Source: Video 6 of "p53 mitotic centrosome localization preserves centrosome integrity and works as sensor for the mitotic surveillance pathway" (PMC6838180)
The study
The authors ask what the tumour suppressor p53 does at centrosomes during mitosis. They remove p53 by RNA interference, or keep it off the centrosomes by other means, in human nontransformed cells, human tumour cells and mouse cells, then examine centrosomes in fixed cells and film living cells.

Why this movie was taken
It belongs to a set of time-lapses comparing control and treated cells, in nontransformed human fibroblasts and in U2OS, a human tumour line. By its caption and file order, this one shows U2OS cells transfected with p53 siRNA (p53i); the match was not confirmed from a label in the frames. It is a single panel of transmitted light without fluorescent markers, so grey levels show cell shape and relief only. The methods say DIC, the video legend says phase contrast; 40x objective, 37 °C. One image every 6 min; the printed clock runs from 0 to 540 min. Scale bar 10 µm.

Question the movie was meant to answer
How does a U2OS cell depleted of p53 behave around cell division, and what becomes of it?

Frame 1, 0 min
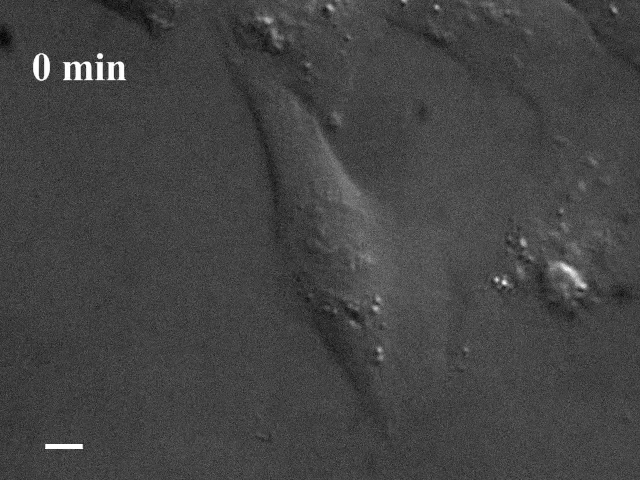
The central U2OS cell is in interphase, flat and firmly attached. It is stretched into a spindle-like form roughly 100 µm long, tapering at both ends, with a smooth, slightly raised body and a few refractile granules, probably vesicles or lipid droplets, clustered toward one end. Neither a rounded body nor a cleavage furrow is visible in it, so it has not visibly entered division; its nucleus and exact cell-cycle stage cannot be read here. Parts of neighbouring cells lie around it, some granular.

U2OS cells come from an osteosarcoma and are known to retain wild-type p53. Before division, such a cell normally duplicates its centrosome once. At mitotic entry it loosens its adhesions, and cortical actomyosin and osmotic pressure round it up. The two centrosomes then organise a bipolar spindle, and once all chromosomes are attached, anaphase and a single furrow yield two daughters that flatten again, usually within one to two hours.

p53 is best known as a nuclear transcription factor that arrests or kills damaged cells, but a fraction sits at mitotic centrosomes. Depleting it, as this cell presumably has been, could disturb spindle poles, remove the brake on abnormal daughters, or both. Without markers, the readouts are rounding, mitotic duration, furrow number and daughter fate.

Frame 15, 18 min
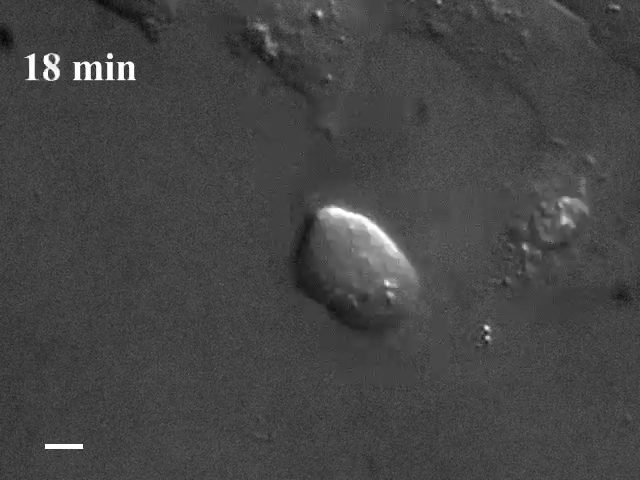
The cell is rounding up, most probably to enter mitosis. It changes little over the first 5 min. By 11 min its tapered ends have begun to withdraw and its body has broadened, and by 18 min the roughly 100 µm spindle-like form has collapsed into a smooth, steep-sided ovoid about 35-40 µm long. Most of the shortening falls within the last imaging interval, so adhesion was lost within minutes, first at the tips and then along the body.

In other cells, Cdk1-cyclin B drives this by dismantling focal adhesions while Ect2-RhoA signalling stiffens the actomyosin cortex and osmotic pressure swells the cell against it. The smooth outline without blebs argues against apoptosis, although simple detachment is not excluded. The granules stay inside, near one end.

Chromosomes and spindle poles are invisible here, so the mitotic phase is unknown, but rounding at 11-18 min gives a start for timing mitosis. The cell called interphase at 0 min was probably already in late G2 or prophase. Rounding itself looks normal despite the presumed p53 loss.

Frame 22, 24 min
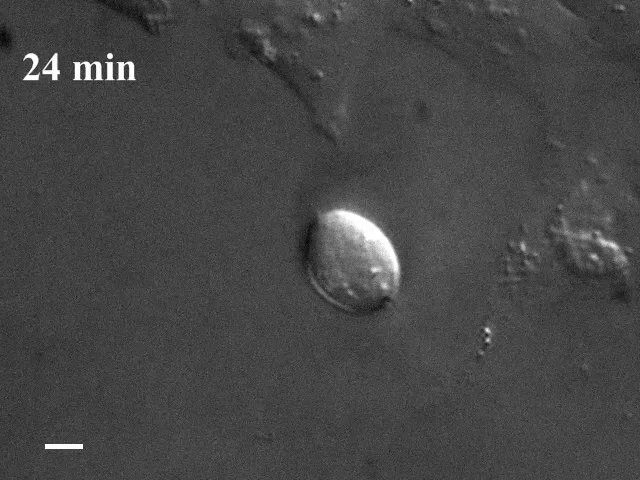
The cell is completing its rounding. Its body tightens from an ovoid of 35-40 µm to one about 30 µm long and 23 µm wide, and the steeper relief at its edge suggests that it is also becoming taller. The change is smaller than in the previous interval, as expected when most adhesions are already gone and cortical tension is pulling in what remains.

The cell is not yet a sphere: small points remain at its two ends, roughly along its former long axis. These may be the last anchored sites, where mitotic cells commonly keep retraction fibres that help orient the spindle, though no fibres are resolved here. The outline stays smooth, without blebs or a furrow, which fits early mitosis, probably prometaphase, when the spindle would be assembling. Whether that spindle is bipolar cannot be seen.

The neighbour's granular body shifts about 10 µm away, leaving some granules behind, through migration or internal rearrangement.

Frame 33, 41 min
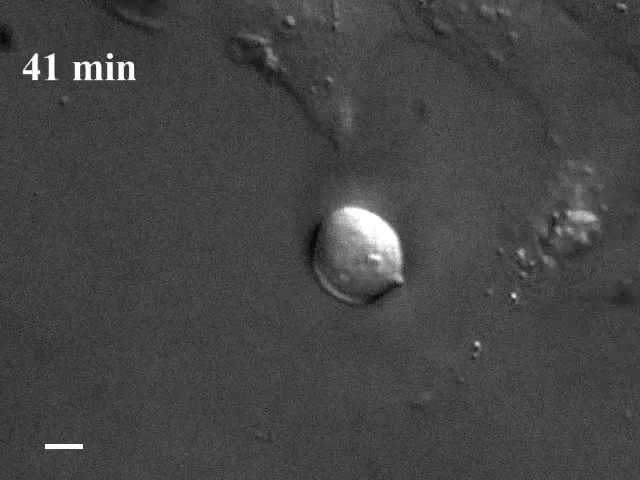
The cell finishes rounding and holds that shape, most probably while its spindle assembles and chromosomes attach. It shortens gradually to about 25 by 23 µm, and the point at one end smooths away. The opposite point persists as a small nipple, probably one last adhesion resisting cortical tension. Some internal granules shift inward from that end, but this does not reveal the spindle.

The cell has been rounded for roughly 23-30 min without a furrow or blebs. Unperturbed U2OS cells often need about this long or longer to satisfy the spindle checkpoint, so this is neither evidence of a delay nor of a p53 effect. Spindle polarity remains unknown.

In the neighbour, one granule leaves a small group and travels about 12 µm toward the granular body, mostly in the last 6 min. The granules I described as left behind may therefore lie in a thin, nearly invisible part of the cell, perhaps carried along microtubules.

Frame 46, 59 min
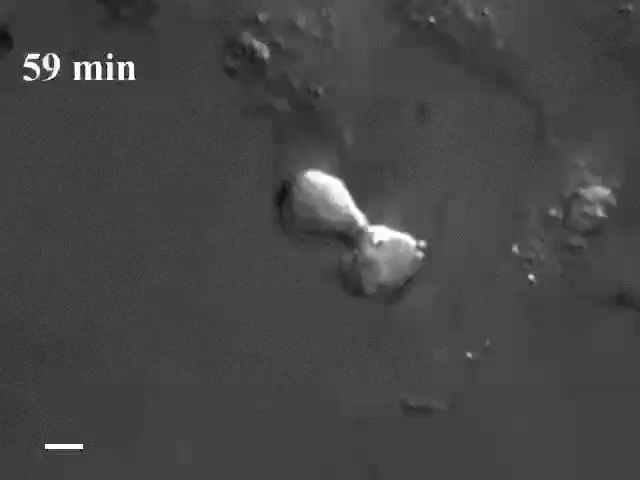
The cell has left mitosis and is in late cytokinesis. It holds its rounded form through 47 min and by 53 min is slightly more elongated, perhaps in anaphase. By 59 min it is two lobes about 20 µm across, joined by a neck only 3-4 µm wide. Ingression therefore took roughly 6 min or less, a normal pace for a RhoA-driven actomyosin ring placed between separating chromosomes.

One furrow and two similar-sized lobes imply a functionally bipolar division, although clustered extra centrosomes or missegregated chromosomes would be invisible. The division axis points toward the persistent nipple, consistent with that adhesion helping orient the spindle. Small protrusions at that daughter's outer pole are probably polar blebs releasing cortical pressure.

Rounding to cleavage took about 35-48 min, so presumed p53 loss caused no obvious arrest here. The daughters remain joined, so abscission cannot be claimed; any defect may yet appear in the bridge or in their fate.

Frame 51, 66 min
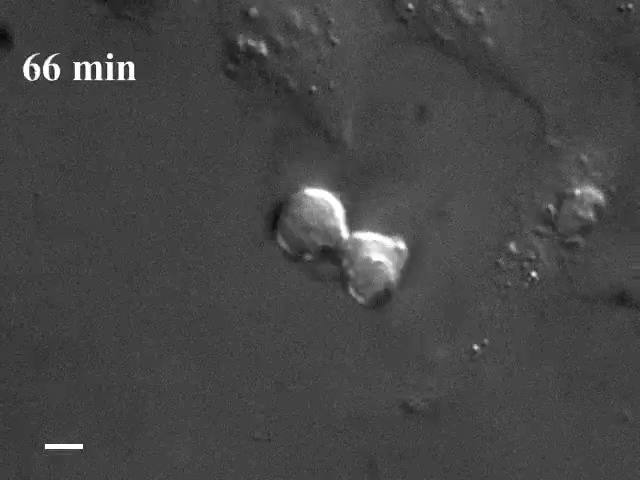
The two daughters are finishing furrow ingression and pulling back toward each other, still joined or at least touching. The stretched, tapering neck of 59 min has shortened to a narrow junction, and the daughter that was pear-shaped is now almost spherical, about 18-20 µm across. Its cortex probably drew the neck cytoplasm back into the cell body, leaving only a short midbody bridge, too small to resolve here. The daughters' centres have moved from about 24 to 20 µm apart, which could reflect elastic recoil as anaphase elongation ends.

The approach raises the possibility of furrow regression, but the cleft stays sharp and the neck has not widened. Abscission usually comes much later, so a binucleate outcome cannot yet be excluded.

The other daughter becomes angular and ridged. Its two outer protrusions have disappeared within one imaging interval, as transient polar blebs would, while small bumps now mark the lower margins of both daughters. Neither has clearly respread, and nothing here distinguishes p53 loss from normal cytokinesis.

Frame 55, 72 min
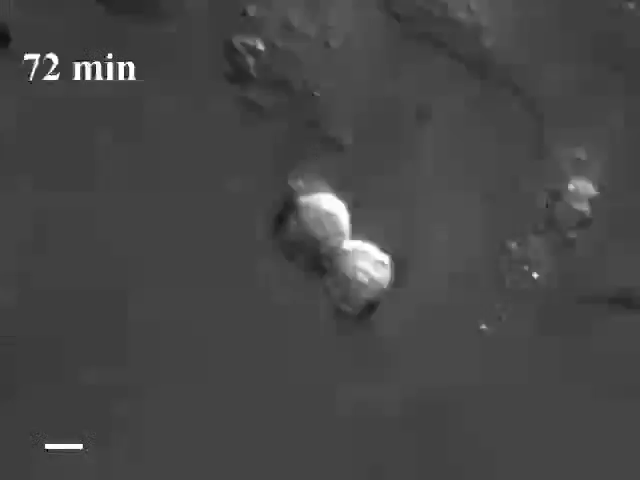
The daughters keep drawing together, and one may be starting to respread. Their centres close from about 20 to 18 µm apart and the pair turns slightly, as if each is pulling on a shared bridge or on new attachments. The cleft between them is still sharp on one side but lies in shadow on the other, so a broader contact between two cells cannot be told from early furrow regression.

A thin, low-relief flap about 5 µm deep has appeared at the outer pole of the daughter that was nearly spherical. It is probably a first lamellipodium, formed as falling Cdk1 activity lets Rac-driven actin assembly and adhesion resume; a bleb is possible, and the coarse compression of this frame hides its edge. The other daughter loses its angular corner and rounds up, though ridges remain.

In the neighbour, another granule moves about 6 µm toward the granular body, supporting a thin, unseen extension there.

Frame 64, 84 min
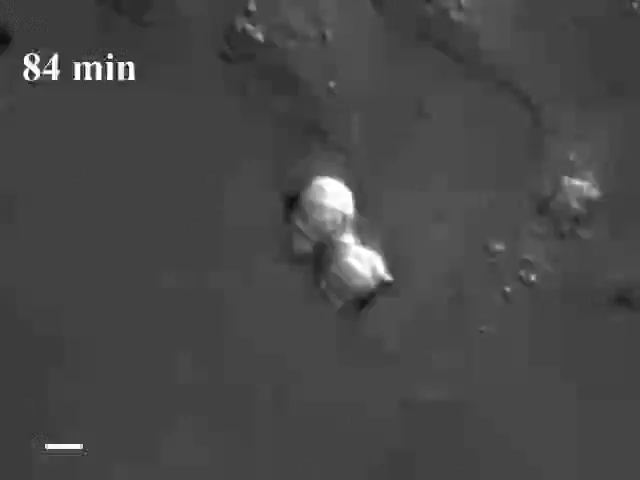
The two daughters are beginning to respread, probing the substrate unevenly while their bodies stay rounded. The flap on one daughter's outer pole lasts to 78 min, which favours a lamellipodium over a short-lived bleb, and has retracted by 84 min. That daughter now has a thin lobe low on its flank, beside the cleft. By 78 min the other daughter extends a pointed projection from its outer side; the crescent along its lower edge also outlined the rounded mother, so it is not evidence of spreading. Rac-driven protrusion and new integrin adhesions probably underlie the real protrusions as mitotic kinase activity falls.

At 78 min thin cytoplasm seems to span one side of the cleft, reopening the question of furrow regression. By 84 min that side is indented again and the centres are about 18 µm apart, so overlapping lamellae and a partly reopened bridge both fit. Respreading is weak: 25-31 min after cleavage both bodies are still round, whereas the control-siRNA U2OS pair filmed for this study was angular within about 6-12 min and elongated and flattening by about 20 min. One cell each cannot assign this difference to p53.

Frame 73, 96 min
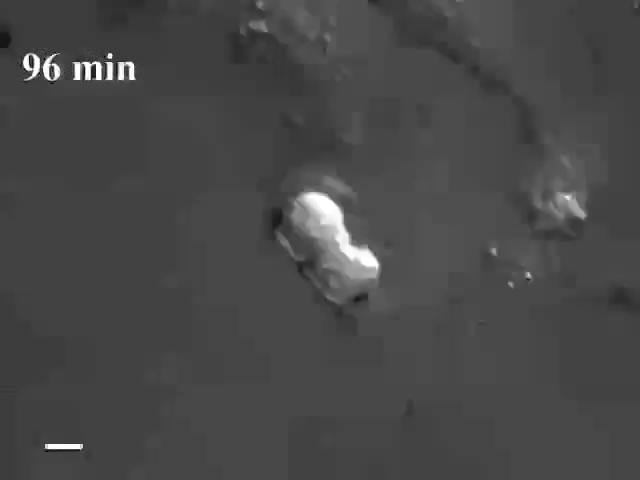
The daughters' separation now looks less secure: their junction broadens as they move together, strengthening the possibility of furrow regression. At 90 min the waist is already roughly 10-12 µm wide, with granular material across it. At 96 min it is no narrower: a shallow indentation remains on one flank and a clearer notch on the other, granules lie across the waist without a visible boundary, and the centres have closed from about 18 to 16 µm. A failed midbody anchor could let the cytoplasm rejoin, but two daughters pressed together would look similar, because membranes are not resolved.

Protrusion continues. The lower daughter extends a ruffled lamella about 8 µm wide at 90 min, probably Rac/Arp2/3-driven; by 96 min only a narrow, thin remnant is left. The upper daughter's flank lobe has shrunk away. The neighbour above advances a ruffled edge toward the upper daughter, so the thin sheet at her pole at 96 min may belong to either cell.

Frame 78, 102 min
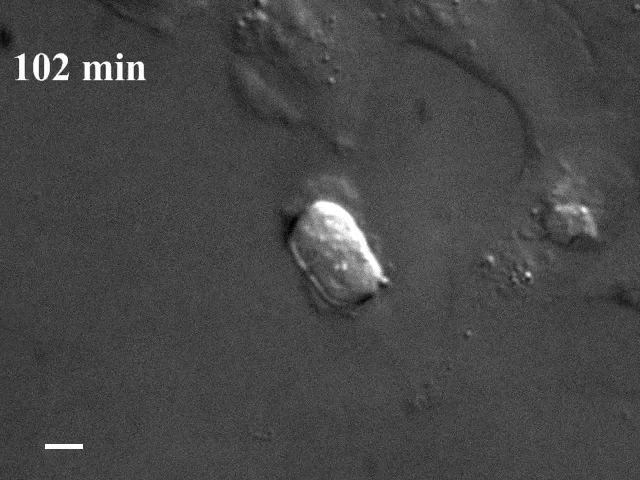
The two daughters appear to be fusing back into one cell: cytokinesis has most probably failed by furrow regression, about 43 min after the deep cleft at 59 min. At 96 min both flanks were still indented and each daughter had its own edge crescent; by 102 min the cleft is gone, the two crescents run together into one nearly continuous edge, and one smooth, barrel-shaped body, about 29 by 18 µm, remains. Granules lie across the former division plane with no visible boundary.

Probably the ring or midbody lost its hold on the membrane, letting cortical tension reopen the bridge; trapped chromatin is another possible cause. Two tightly pressed daughters remain possible, because neither nuclei nor membranes are resolved. If regression holds, the cell is probably binucleate and tetraploid. p53 does not always stop such cells: in other lines most drug-induced binucleate cells entered mitosis whatever their p53 status, but divided multipolarly more often when p53 was defective (PMC3208627). One cell cannot show that p53 loss caused the failure.

The sheet at the upper pole now appears separated from the neighbour's edge, so it probably belongs to this cell.

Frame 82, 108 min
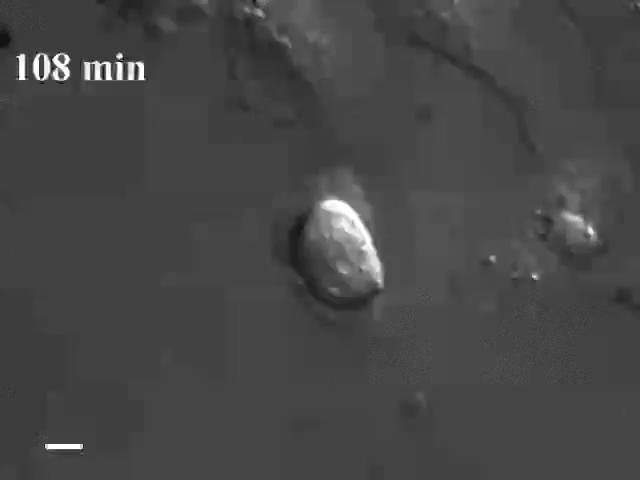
The cell keeps a single, undivided outline, which modestly strengthens the case for furrow regression. No cleft returns on either flank, and the barrel-shaped body becomes a smoother egg about 28 µm long and 21 µm across, narrower at the upper pole. A cortex pulling on one shared cytoplasm would tend to smooth the shape like this. Two closely pressed daughters would more likely keep a notch, but coarse compression could hide a fine boundary, and nuclei are still not visible, so binucleation remains an inference.

The cell remains tall and has not flattened. The thin sheet at its upper pole persists, reaching roughly 8 µm from the body, which favours an attached lamella, probably Rac-driven, over a passing bleb. The small spike at the lower corner shortens to a point, probably a retracting protrusion or adhesion. Smooth, unblebbed edges give no sign of apoptosis so far.

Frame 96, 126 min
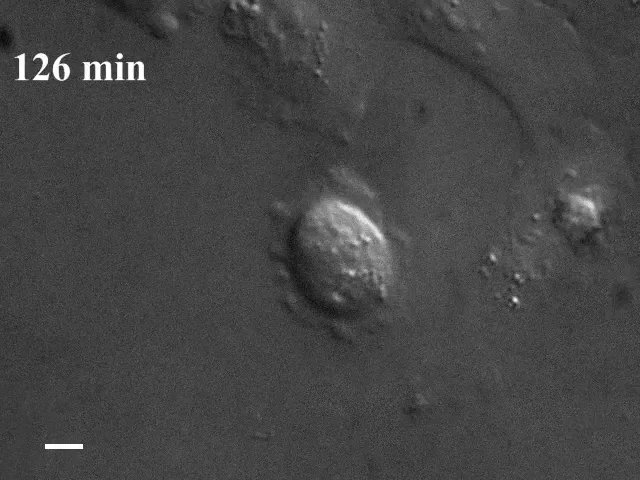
The undivided cell is now respreading as one unit, which further favours furrow regression over two daughters pressed together. Its raised body broadens gradually, from about 28 by 21 µm to roughly 32 by 25 µm, while its relief softens, as expected when a tall cell begins to flatten. A low basal skirt, already present along the lower flank at 108 min, becomes irregular by 120 min, and by 126 min small projections ring most of the cell, joining the sheet at its upper pole. Probably Rac-driven actin assembly and new integrin adhesions are pulling the body down as cortical tension relaxes on mitotic exit.

No cleft reopens, and granules are spread through the body without a dividing line. Two daughters spreading would be expected to move apart, but two nuclei still cannot be resolved, so binucleation remains inferred. Continued adhesion without obvious blebbing argues against death at this stage. The p53 status that might later limit such a cell's cycling cannot be read from shape.

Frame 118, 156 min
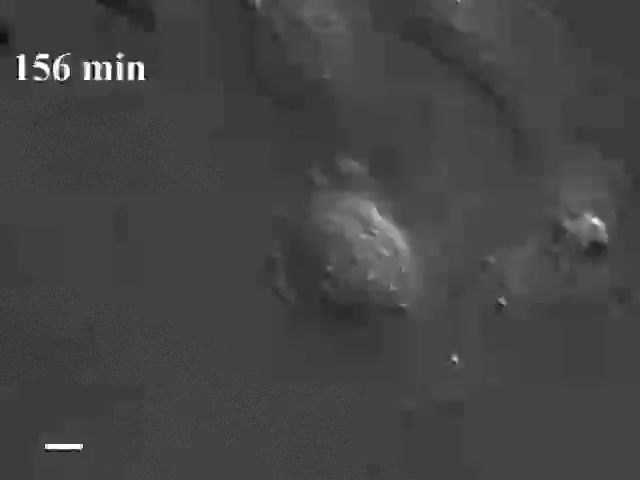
The undivided cell is spreading as one unit, replacing scattered protrusions with broader lamellae. By 138 min, its separate projections are giving way to longer, ruffled edges; at 150 min, these surround much of the body and span about 45 µm, probably through Arp2/3-driven actin assembly behind new integrin adhesions. The central bulk broadens only slightly and softens in relief, so thin-edge spreading leads flattening. The patchier rim at 156 min coincides with coarse compression and does not establish retraction.

No cleft returns. A short row of granules near the lower flank at 132-138 min breaks up by 144-150 min, consistent with mixing in one cytoplasm rather than a lasting partition. This further favours regression, although two nuclei remain unresolved and p53's role untested. No blebbing or shrinkage suggests death.

In the neighbour, a granule apparently leaves its group and moves about 20 µm away from the granular body between 132 and 144 min, then stops: perhaps microtubule transport through thin cytoplasm, although loose debris is possible.

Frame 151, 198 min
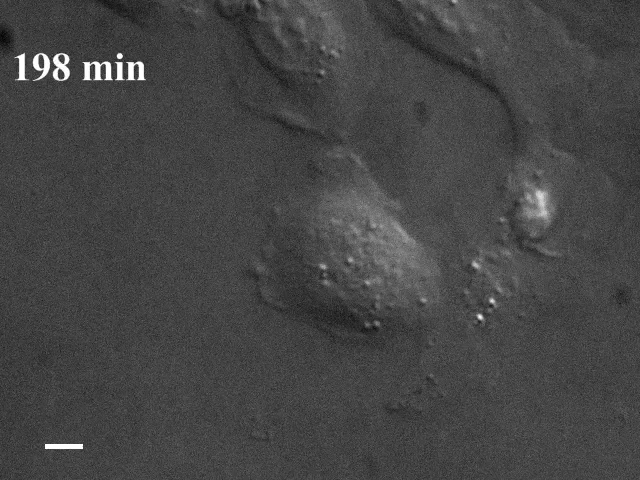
The undivided cell is flattening in earnest, so the bulk is now following the thin edges. At 162-168 min its margin is still a ring of separate ruffles; from 174 min these merge into broader lamellae, and by 198 min body and sheet grade into one low, roughly triangular cell about 50 µm across. The body has broadened from about 30 to 40 µm, its relief softer. Maturing integrin adhesions and lower cortical tension probably drive this. Its upper sheet now meets, or nearly meets, the neighbour's ruffled edge.

The cell spreads as one unit, with no cleft and with granules scattered throughout. About 140 min after furrowing, this makes lasting regression more likely, but two nuclei remain unresolved. Nothing suggests death or a second mitosis.

The neighbour's stray granule stays put until 192 min, then apparently returns about 12 µm to its group by 198 min. That favours bidirectional microtubule transport over loose debris. The granular body meanwhile shifts and becomes a compact oval.

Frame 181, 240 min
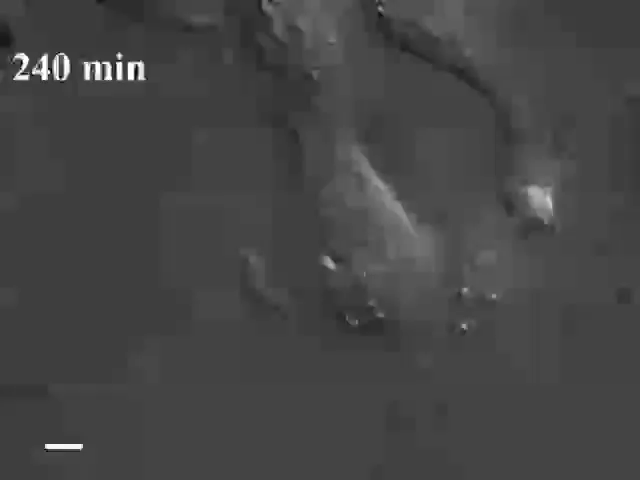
The undivided cell is taking on a polarised, adherent shape, replacing its all-round spreading. Its upper end draws out into a taper by 216-228 min and appears continuous with the neighbour's sheet, probably through overlap or cell-cell adhesion; fusion cannot be inferred. The flank beside this taper straightens into a taut edge, probably held by contractile actomyosin bundles between adhesions. On the opposite lower flank, a broad thin lamella keeps its ruffled outer edge about 15 µm beyond the raised body. At 240 min that edge seems detached only because coarse compression hides the sheet.

No cleft reopens, and the cell keeps one body about three hours after furrowing, as expected after lasting regression. Two nuclei are still unresolved, so binucleation and any contribution of p53 loss remain inferred. Continued adhesion without blebbing gives no sign of death.

The neighbour's compact granular body loosens into an irregular cluster by 216-228 min, while its outlying granules largely stay grouped, so earlier long-range transport has quietened.

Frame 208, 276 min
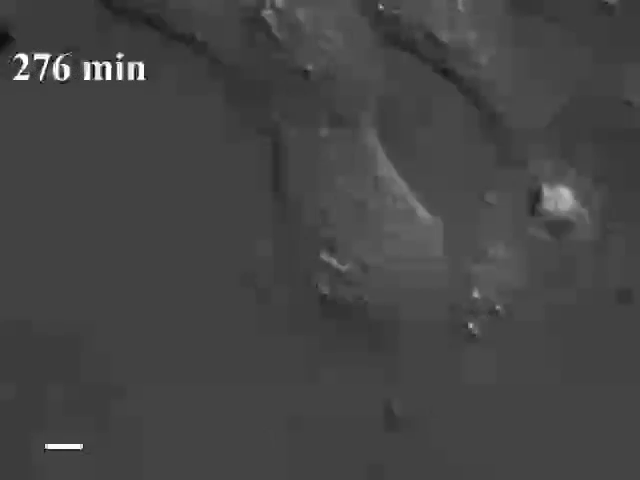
The undivided cell is still flattening, and its edges are now doing different jobs. The flank facing the granular neighbour changes from nearly straight to a smooth inward arc ending at a sharp lower corner by 258 min, and keeps that form to 276 min. Such arcs commonly form where contractile actomyosin bundles pull an unattached edge between two adhesions. On the opposite lower flank, the lamella's ruffles fade while its edge stays in place, still faintly visible at 276 min, so protrusion is quietening rather than reversing. Meanwhile the upper taper broadens, although the thin margin there could belong to the adjoining cell.

No cleft returns about 215 min after furrowing, which still favours stable regression, but nuclei remain unresolved. Nothing suggests death or a new mitosis.

The neighbour's granular body becomes compact again, and a thin granular sheet now shows around its outlying granules, nearly reaching the central cell's corner. This supports their lying in spread cytoplasm rather than being debris.

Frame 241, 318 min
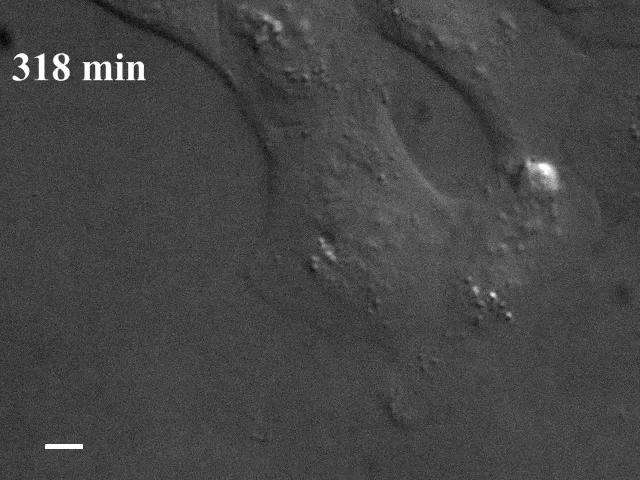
The undivided cell is close to fully flattened, its bulk now draining into thin sheets. Its raised body loses almost all relief by 318 min, and its granules lie scattered through it. The inward arc facing the granular neighbour stays in place but softens, and its sharp lower corner blends into that neighbour's sheet by about 294-318 min, probably by overlap or adhesion. On the opposite lower flank, short ruffles appear at 282 and 300 min, and at 306 min a ruffle about 25 µm long runs along the margin before it fades to a faint line by 318 min. The margin itself does not move, so protrusion there comes in bursts that gain no ground. Granules also appear in the low zone beneath the cell from about 294 min, evidence of thin cytoplasm there, though its owner is unclear.

No cleft returns about 260 min after furrowing, but even this flat cell reveals no countable nuclei, so binucleation stays inferred. Nothing suggests death.

The neighbour's compact body shifts about 7 µm; a granular band joins it to the outlying granules and a curved thin edge surrounds it, suggesting one spread cell.

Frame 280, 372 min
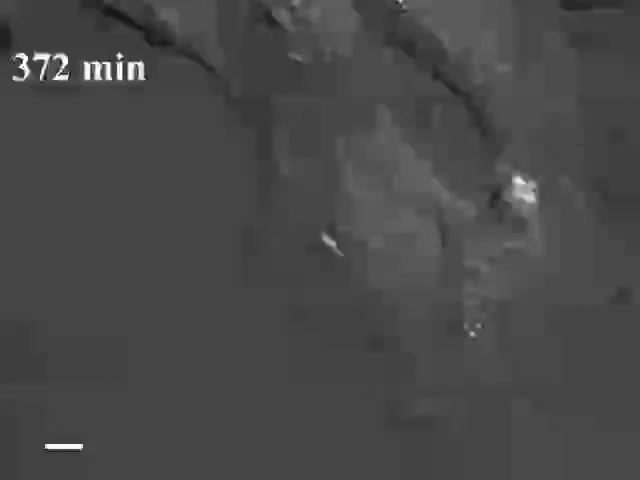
The undivided cell has settled into a stable, spread interphase-like state, with no cleft returning more than five hours after furrowing. Regression therefore looks lasting, although nuclei remain uncountable, so binucleation is still inferred. The arc facing the granular neighbour holds its place, consistent with actomyosin tension anchored at fixed adhesions. The opposite lower lamella keeps its low, irregular margin in the same place through 372 min. No rounding or blebbing suggests a new mitosis or death.

From about 342 min a short, steep boundary appears on the side of the body facing the granular neighbour, just below the arc's corner, and it is sharp by 366-372 min. It bends along a smooth, slightly raised part of the body, so it may be the edge of the nuclear region as readily as a contact with the neighbour's sheet. It therefore does not decide between overlap, adhesion and fusion of the two cells.

The neighbour's compact body drifts about 6 µm, while its outlying granules narrow from a loose group into a column and shift about 8 µm in a similar direction. This gradual joint movement probably reflects whole-cell rearrangement more than transport of individual vesicles.

